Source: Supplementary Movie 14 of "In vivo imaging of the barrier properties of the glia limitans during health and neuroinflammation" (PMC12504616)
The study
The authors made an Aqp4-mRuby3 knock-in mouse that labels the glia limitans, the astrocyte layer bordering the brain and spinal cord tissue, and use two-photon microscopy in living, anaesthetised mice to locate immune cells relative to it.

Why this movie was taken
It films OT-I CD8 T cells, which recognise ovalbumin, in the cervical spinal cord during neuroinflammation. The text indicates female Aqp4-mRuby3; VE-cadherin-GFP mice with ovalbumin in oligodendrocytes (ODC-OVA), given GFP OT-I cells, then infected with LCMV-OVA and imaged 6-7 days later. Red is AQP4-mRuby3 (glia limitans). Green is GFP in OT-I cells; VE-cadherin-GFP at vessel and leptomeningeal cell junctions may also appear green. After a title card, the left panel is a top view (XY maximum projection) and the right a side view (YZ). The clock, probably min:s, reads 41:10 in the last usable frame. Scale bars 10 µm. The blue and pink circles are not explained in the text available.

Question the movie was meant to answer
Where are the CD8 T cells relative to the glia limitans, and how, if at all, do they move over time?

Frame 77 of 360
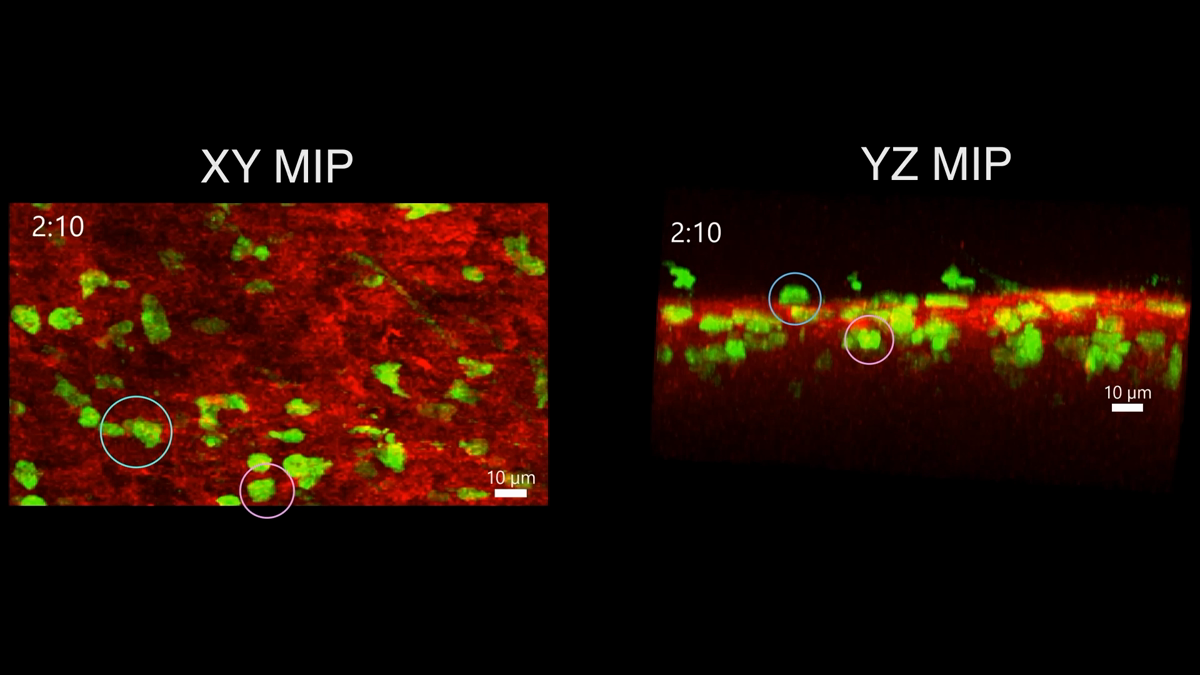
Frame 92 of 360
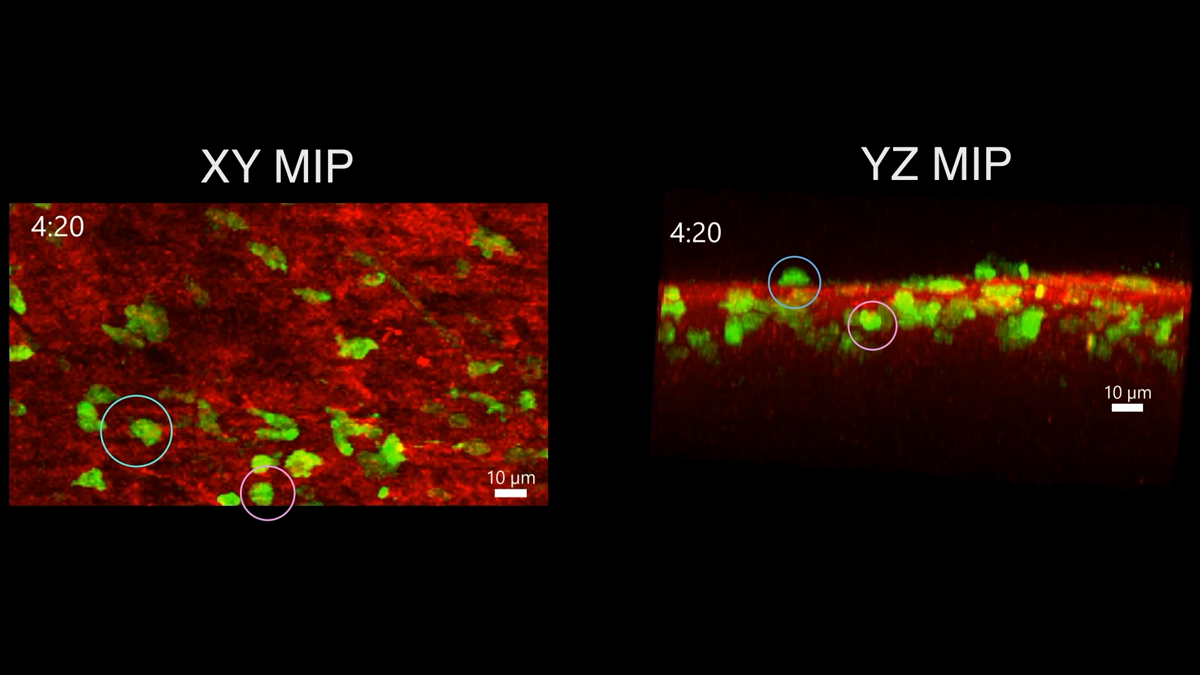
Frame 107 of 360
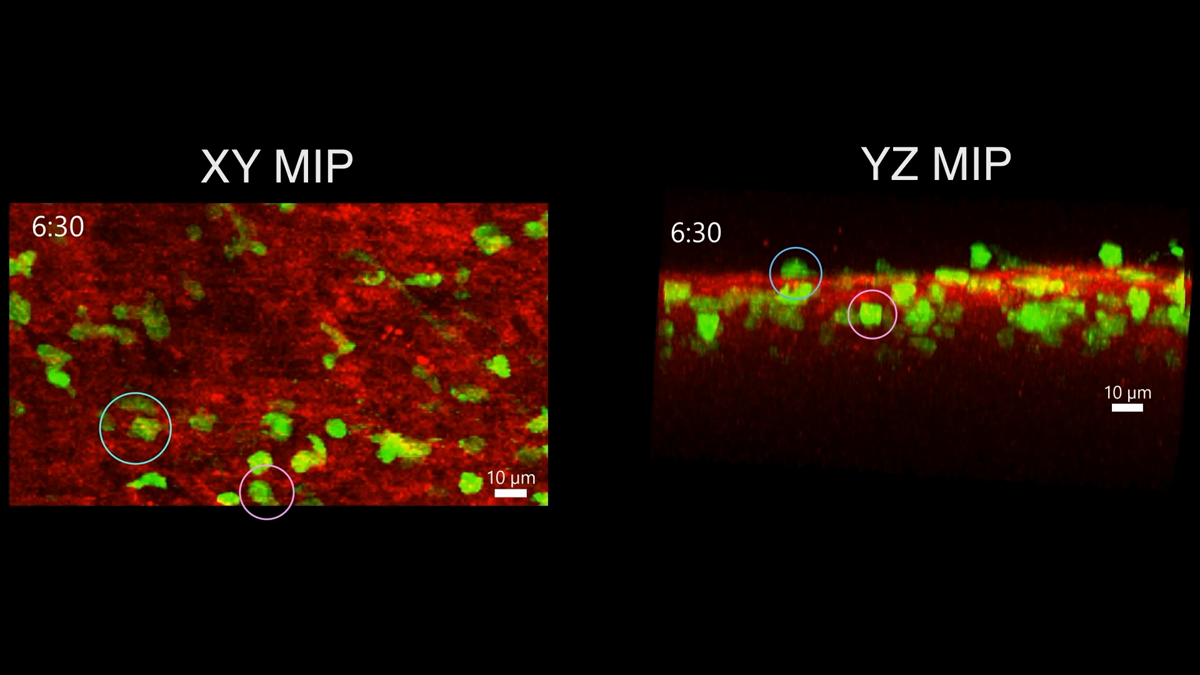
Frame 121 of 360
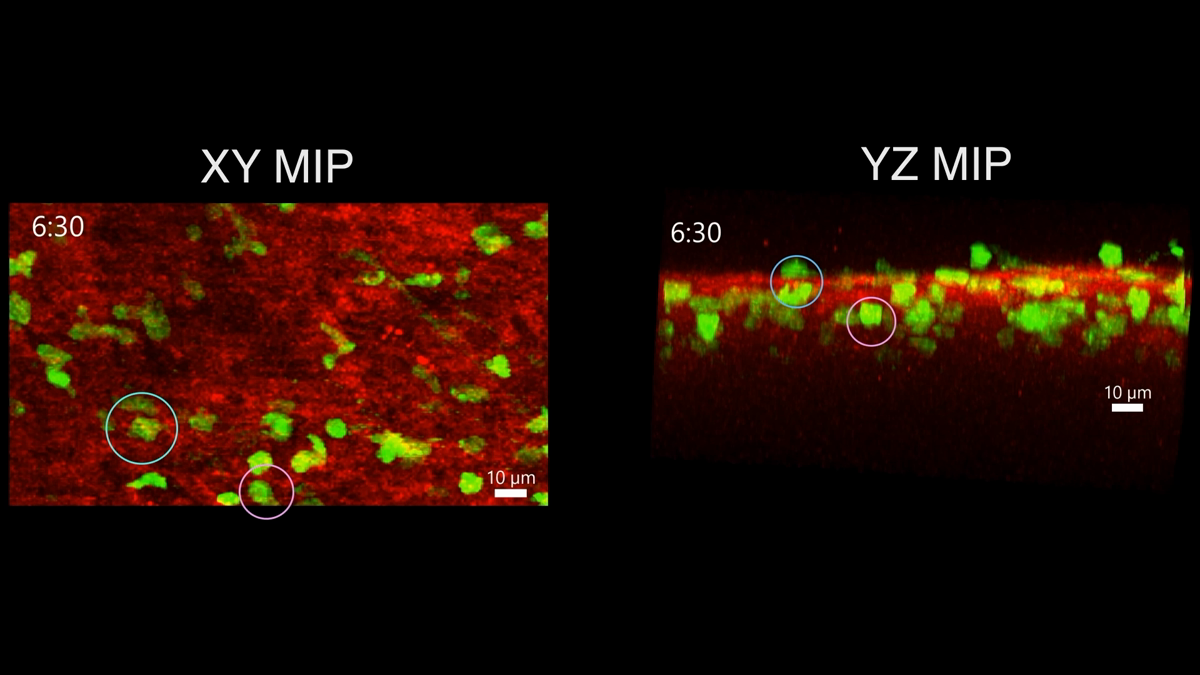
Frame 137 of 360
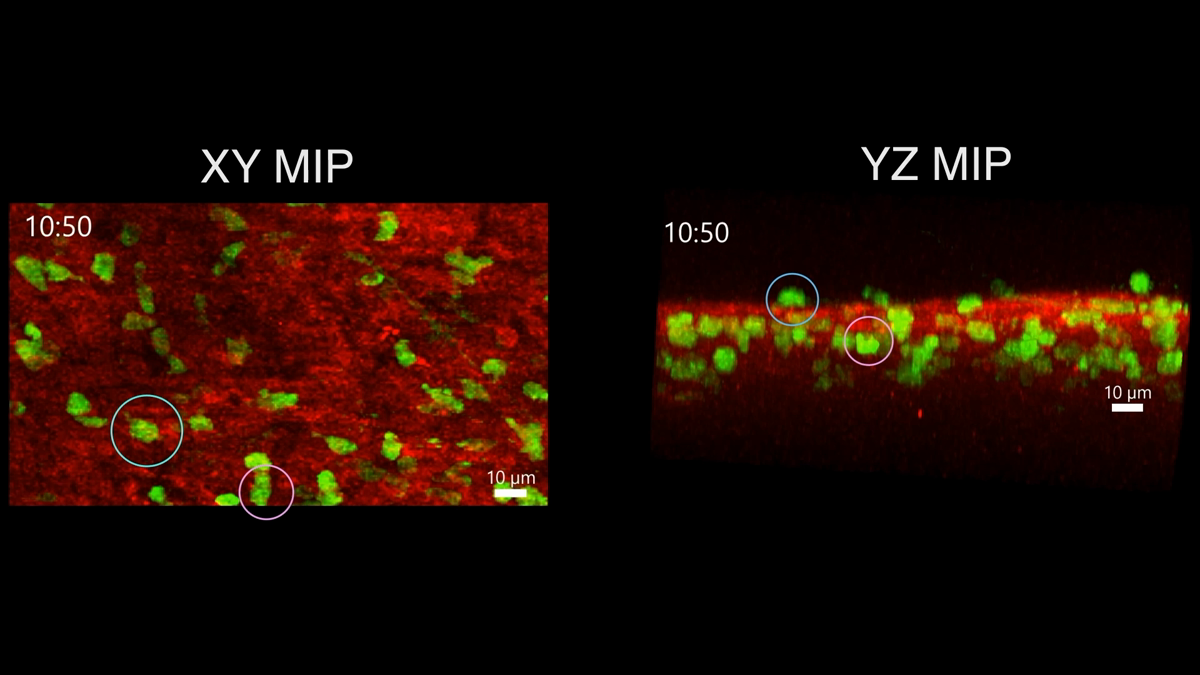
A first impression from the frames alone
Long-resting T cells at different depths lie in one surface strip. Seen: the outer circled cell, the ringed site near the edge, the compact outer-edge cell and a deep bright cell all map to roughly the lower quarter to third of the top view, a strip about 25 µm wide. Cells elsewhere mostly turn over between steps. Two of these cells match between views only by the shared axis. Inference: arrest may follow a local feature of the tissue that acts through the barrier, such as a vessel, a chemokine source or an APC-rich strip, and not the side of the glia limitans a cell is on. The notes treated each stationary cell separately. A small ring-like cell outside the strip also stays, so the pattern is not absolute.

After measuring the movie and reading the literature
Parked T cells near one edge, strip unproven
In one film, five T-cell positions stay occupied for about 41 minutes at different depths and all lie in the lower quarter of a small view, but that grouping is weak statistically, other T cells there pause no more than elsewhere, and a second film of the same disease shows no such strip.

The tests that a shared strip needs came out mixed or against it. Five of five robust resting positions fall within about 22 µm, which is unusual against an even spread (P=0.013) and less so against where moving cells lie (P=0.037). But three of them form one cluster 9-15 µm across; counted once, P is 0.091 and 0.135. Adding a faint crescent-shaped object outside the strip gives 0.052 and 0.13. The pattern was noticed before it was tested, and the field is cropped at that edge, so there may be no strip at all. Other T cells pause no more there: 27 of 134 stay put for one step, against 71 of 294 elsewhere. In the one comparable movie, movie 15, six resting sites spread over 38 of 57 µm, though that small view has little power. Movie 13 is too short.

What is seen is long residence. Over 20 volumes taken 130 s apart, the five positions are filled in at least 95% of steps, and they survive every raw threshold tried. Shuffling in x while keeping each row's crowding never reproduces this (at most 48 px against 1,881). A sixth cell settles in the same rows from about step 6.

The resting cells lie at different depths. The side view shares the long axis of the top view (r=0.77 against 0.18), so sites can be matched: one is 2.2 µm above the outer edge of the glia limitans, a pair 4.8 µm below, and two about 12-13 µm below.

Matching also exposes an error. The pink rings in the two views mark different cells, 11-12 µm apart. The deep ringed cell best fits the half-cropped cell at the lower edge of the top view; the cell ringed in the top view lies near the glia limitans band. The first reader therefore listed one cell twice. The top-view ringed site also doubles from about step 5 and may hold several cells in turn.

The paper plots slower movement both above and below the glia limitans, and a referee remarked on unmoving cells. Fig. 10e and Supplementary Fig. 9 give no map of resting cells. The nearest paper opened, PMC10511632, reports slowing above and below the pia in the same model; PMC4643016 reports arrest and clustering around particular vessels in malaria. Only the shared placing is new, and it is weak. Cause is untested: a static red streak in the strip is unidentified, and no vessel or myeloid label is present. Local clumping plus chance is my preferred reading, about 70%.

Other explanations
1. A local feature (vessel, antigen-presenting cells, chemokine source) holding some cells at several depths, about 20%. For: depths from -2 to +13 µm, the scan P values above, a cell settling at step 6, and a static bright red streak near x 300-450 in the strip (by eye only). Against: no extra pausing of other cells, no strip in movie 15, significance lost on merging the cluster or adding the crescent. No vessel or APC channel here.

2. Successive different cells in a denser strip, under 10% as the whole explanation. Against: x-shuffle and compact cells seen step by step at (381,249) and side-view u=213. Likely in part for the top-view pink ring, where the shape doubles from step 5, and possible at the blue ring around steps 11-13.

3. Non-T-cell GFP or autofluorescent objects, about 5% for the five; likely for the crescent at (367,76), beside a static green fibre. If so, leaving it out of the scan is fair.

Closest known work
PMC10511632 (opened by passages) is nearest: same lab, same ODC-OVA/OT-I spinal cord model; CD8 T cells slower both above and below the pia in neuroinflammation. Same: slowing on both sides of a border. Differs: border is the pia; no XY grouping of resting cells in the passages read.

PMC4643016 (opened by passages): in cerebral malaria, T cells arrest perivascularly, cluster around particular vessels and contact CX3CR1+ cells. Same: local clustering and arrest. Differs: brain, malaria, vessels seen, no shared position across the glia limitans.

PMC5387098, PMC10151683 (abstract openings only): spinal cord T-cell imaging in EAE.

Left as new: only the shared XY placing of five resting sites at different depths in one movie, which is weakly supported.

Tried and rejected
Side view matched to the top view's vertical axis: rejected, r 0.18; an earlier fit on a clipped crop (r 0.45) was redone. Denser strip as sole cause: rejected. Drift, bleaching or threshold creating the sites: rejected. Strip slowing the other cells: no difference. One pink-ringed cell in both views: rejected. Strong strip claim (7 of 8 sites, binomial P 0.0009-0.0018): set aside, because the boundary was chosen afterwards, sites are not independent, and it fails under merging. Movie 13 as control: too short.

